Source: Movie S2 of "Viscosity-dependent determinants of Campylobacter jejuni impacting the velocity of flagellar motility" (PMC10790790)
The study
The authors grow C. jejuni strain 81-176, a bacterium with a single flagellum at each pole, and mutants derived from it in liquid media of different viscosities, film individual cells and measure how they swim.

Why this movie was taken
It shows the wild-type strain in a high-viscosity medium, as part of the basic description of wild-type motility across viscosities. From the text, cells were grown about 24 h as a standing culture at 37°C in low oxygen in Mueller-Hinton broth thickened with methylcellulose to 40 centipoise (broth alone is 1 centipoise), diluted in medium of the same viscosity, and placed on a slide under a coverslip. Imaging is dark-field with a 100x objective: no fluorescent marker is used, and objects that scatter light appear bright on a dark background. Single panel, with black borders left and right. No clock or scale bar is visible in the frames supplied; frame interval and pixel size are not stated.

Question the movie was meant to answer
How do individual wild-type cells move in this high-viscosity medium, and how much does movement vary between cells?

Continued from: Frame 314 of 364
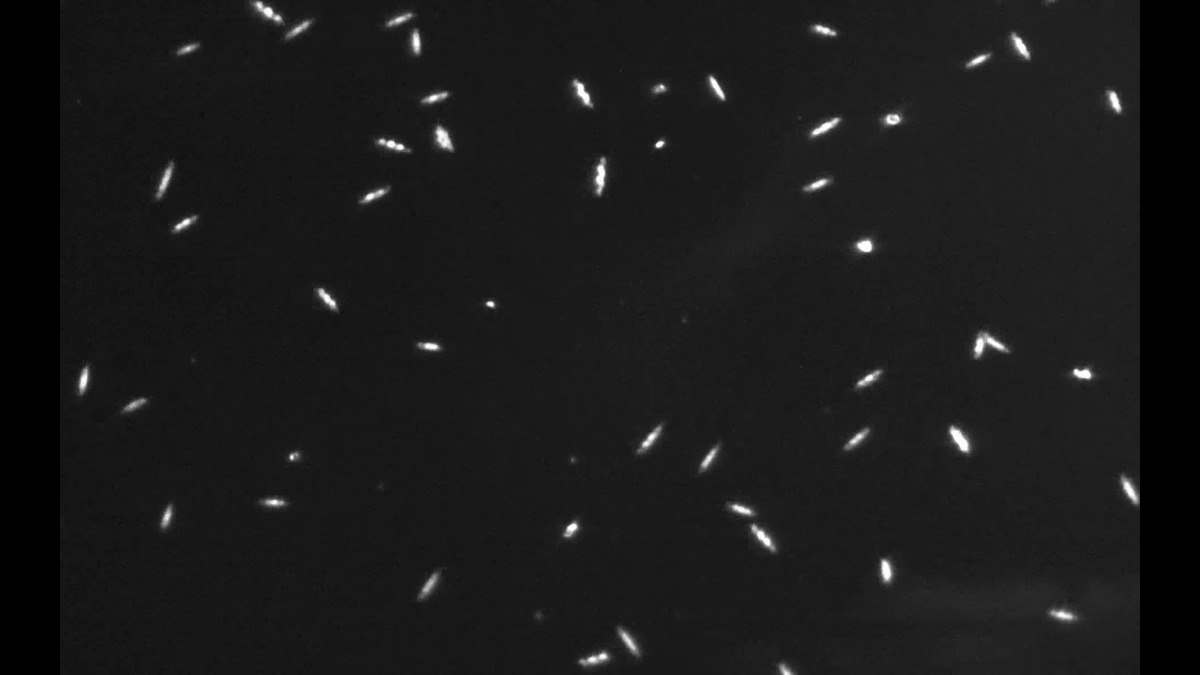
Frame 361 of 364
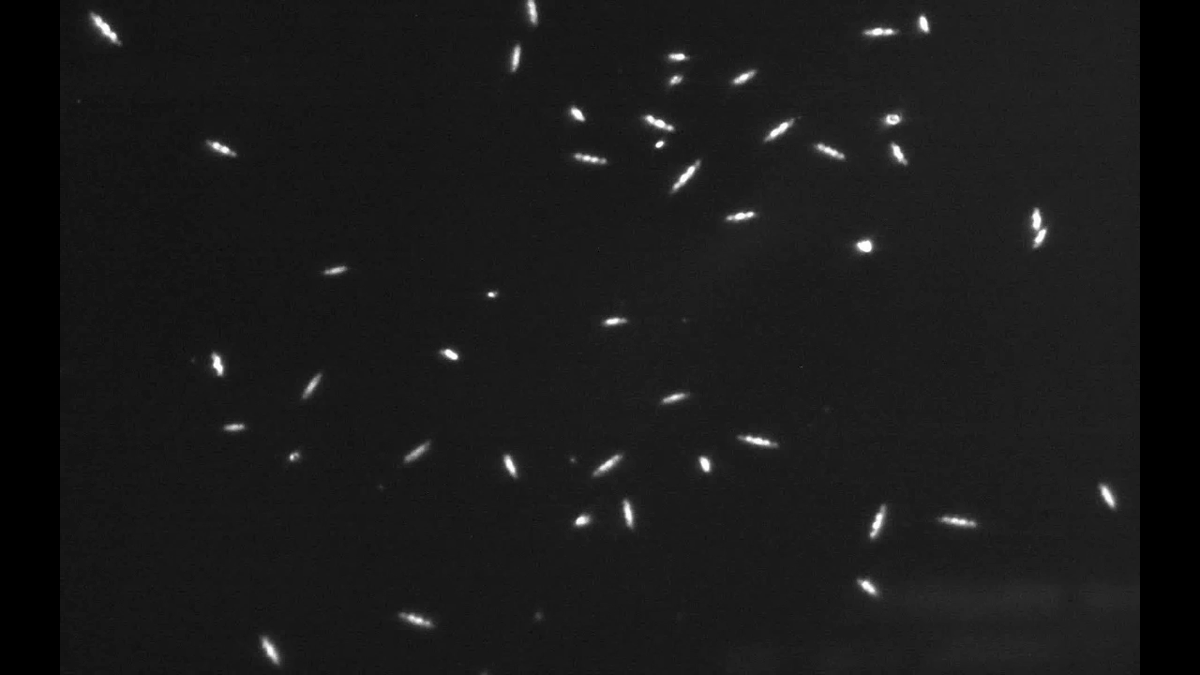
Wild-type swimming persists to near the end of the movie: rods keep entering, leaving and crossing with mixed headings, so their motors still drive travel at 40 centipoise. Speeds still differ more than threefold between the slowest and fastest tenths of swimmers. Reversals remain frequent. At least six rods with no neighbour touching them turn back along their own axis, around frames 325 to 343, and one of them, in mid-field, turns twice with a run of about eight lengths between. Either pole can thus lead in the same cell. Swimmers bunch beside the bright compact cell and in the lower middle, then spread out, and the right side ends up sparser, again with no lasting aggregation.

The cells that do not swim freely differ among themselves. The ring-like and bright compact cells never move. The compact cell at top centre keeps circling about half a body length wide, always the same way but about a quarter more slowly than early on, so the motor probably still turns with less speed or more drag. The ovoid cell at lower centre creeps one way by almost half a length, perhaps through weak thrust or slipping attachment. The small compact cell left of centre shifts about a third of a length around the time swimmers come alongside, so its attachment is probably looser than I described; contact may have nudged it.

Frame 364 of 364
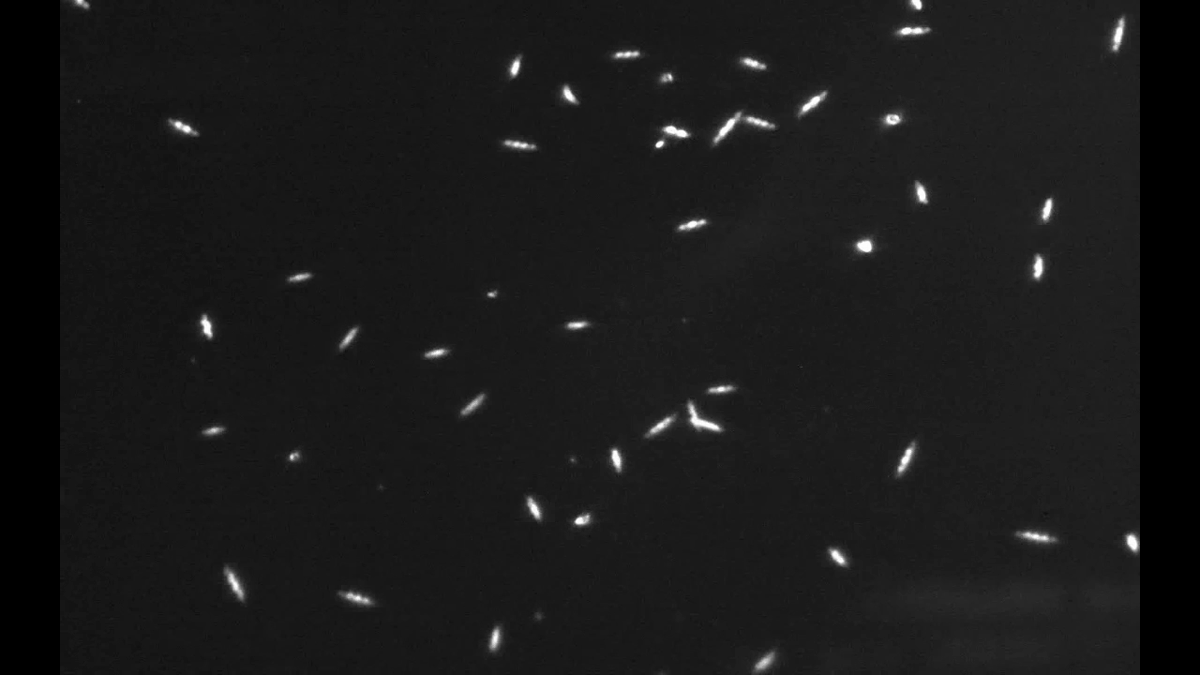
Wild-type cells are still driving themselves along their own axes as the movie ends, and the short interval lets me follow most of them. Long beaded rods heading for the right edge, and from the ring-like cell's neighbourhood toward the top centre, cover about two body lengths. A similar rod creeping past the tiny fixed spot makes only half a length, a roughly fourfold spread that probably reflects net thrust or drag near the glass.

Two rods near the top may reverse: one moves down half a length and partly returns, while another advances, then backs up as its axis swings. Motor switching would fit, though the steps are short and the flagella unseen. Two opposed cells at right overlap and pass through.

A compact cell at lower centre elongates and runs into a neighbour, so it was a tilted, motile rod. The ring-like, bright compact and ovoid cells stay put. Variation therefore comes from speed among active swimmers, from individual reversals and from a small minority that does not travel.

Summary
Wild-type *C. jejuni* swims by rotating a flagellum at each pole. In other work, almost all cells in thick methylcellulose wrap the leading filament around the body so that both filaments thrust the same way, and a motor switch exchanges their roles (PMC7332011). The filaments are not resolved here, so this movie shows only the resulting travel. Times are frame numbers because the interval is unknown.

From frame 1 on, nearly all elongated cells swam along their own axes in mixed directions, with an early twofold spread in speed. Individual cells reversed from about frame 13, rarely at first and often from about frame 157. Swimmers met, overlapped and separated throughout, without lasting aggregation. The ring-like and bright compact cells never moved. Another compact cell circled in one direction throughout, and one swimmer halted at about frame 167 and swam off again at about 215. Swimming continued to frame 364, with clearly fewer cells then in view.

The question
Largely answered in relative terms. Most wild-type cells swim actively at 40 centipoise, in nearly straight runs broken by individual reversals. The fastest tenth of swimmers move about twice as fast as the slowest tenth early on and more than three times as fast later, as the slow end extends. Longer profiles tend to be faster, though a tilted cell both looks short and shows less of its travel. A small minority, about six to nine objects at a time, does not travel (1–364).

The movie does not give absolute speeds, since frame interval and scale are missing. On its own it cannot show what viscosity changes, nor can it show flagellar wrapping.

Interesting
1. Not travelling does not mean a dead motor. The compact cell at top centre circles about half a body length wide, more than 20 turns and never backward (1–364), which fits a tethered cell spun by its own motor. An initially free swimmer arrested as an ovoid and left again (167–215), so arrest can be reversible. The movements are certain; tethering by a pole or flagellum is likely. Labelled flagella seen close to the glass would test it.

2. Cells back up without turning around while neighbours hold course (13, 94, 109, 121, 163, 172, 184, 301, 325). Some stop first or look shorter at the turn, and some turn twice. Many have no neighbour touching them, so individual motor switching with either pole able to lead is very likely. High-speed imaging of labelled filaments, with a non-switching chemotaxis mutant, would test it.

3. The population changes during the movie. Clean reversals become about tenfold more frequent for the time isolated swimmers can be followed (before 104 against after 157), typical speed falls by about a quarter, the circling cell slows similarly, and the number in view falls by nearly half, while the fixed minority does not clearly grow. The changes are measurable, although few early reversals make the tenfold figure rough. Falling oxygen or energy, light exposure, or swimmers leaving the focal plane could contribute, but that is a guess. Focal stacks under controlled oxygen and illumination would separate these.

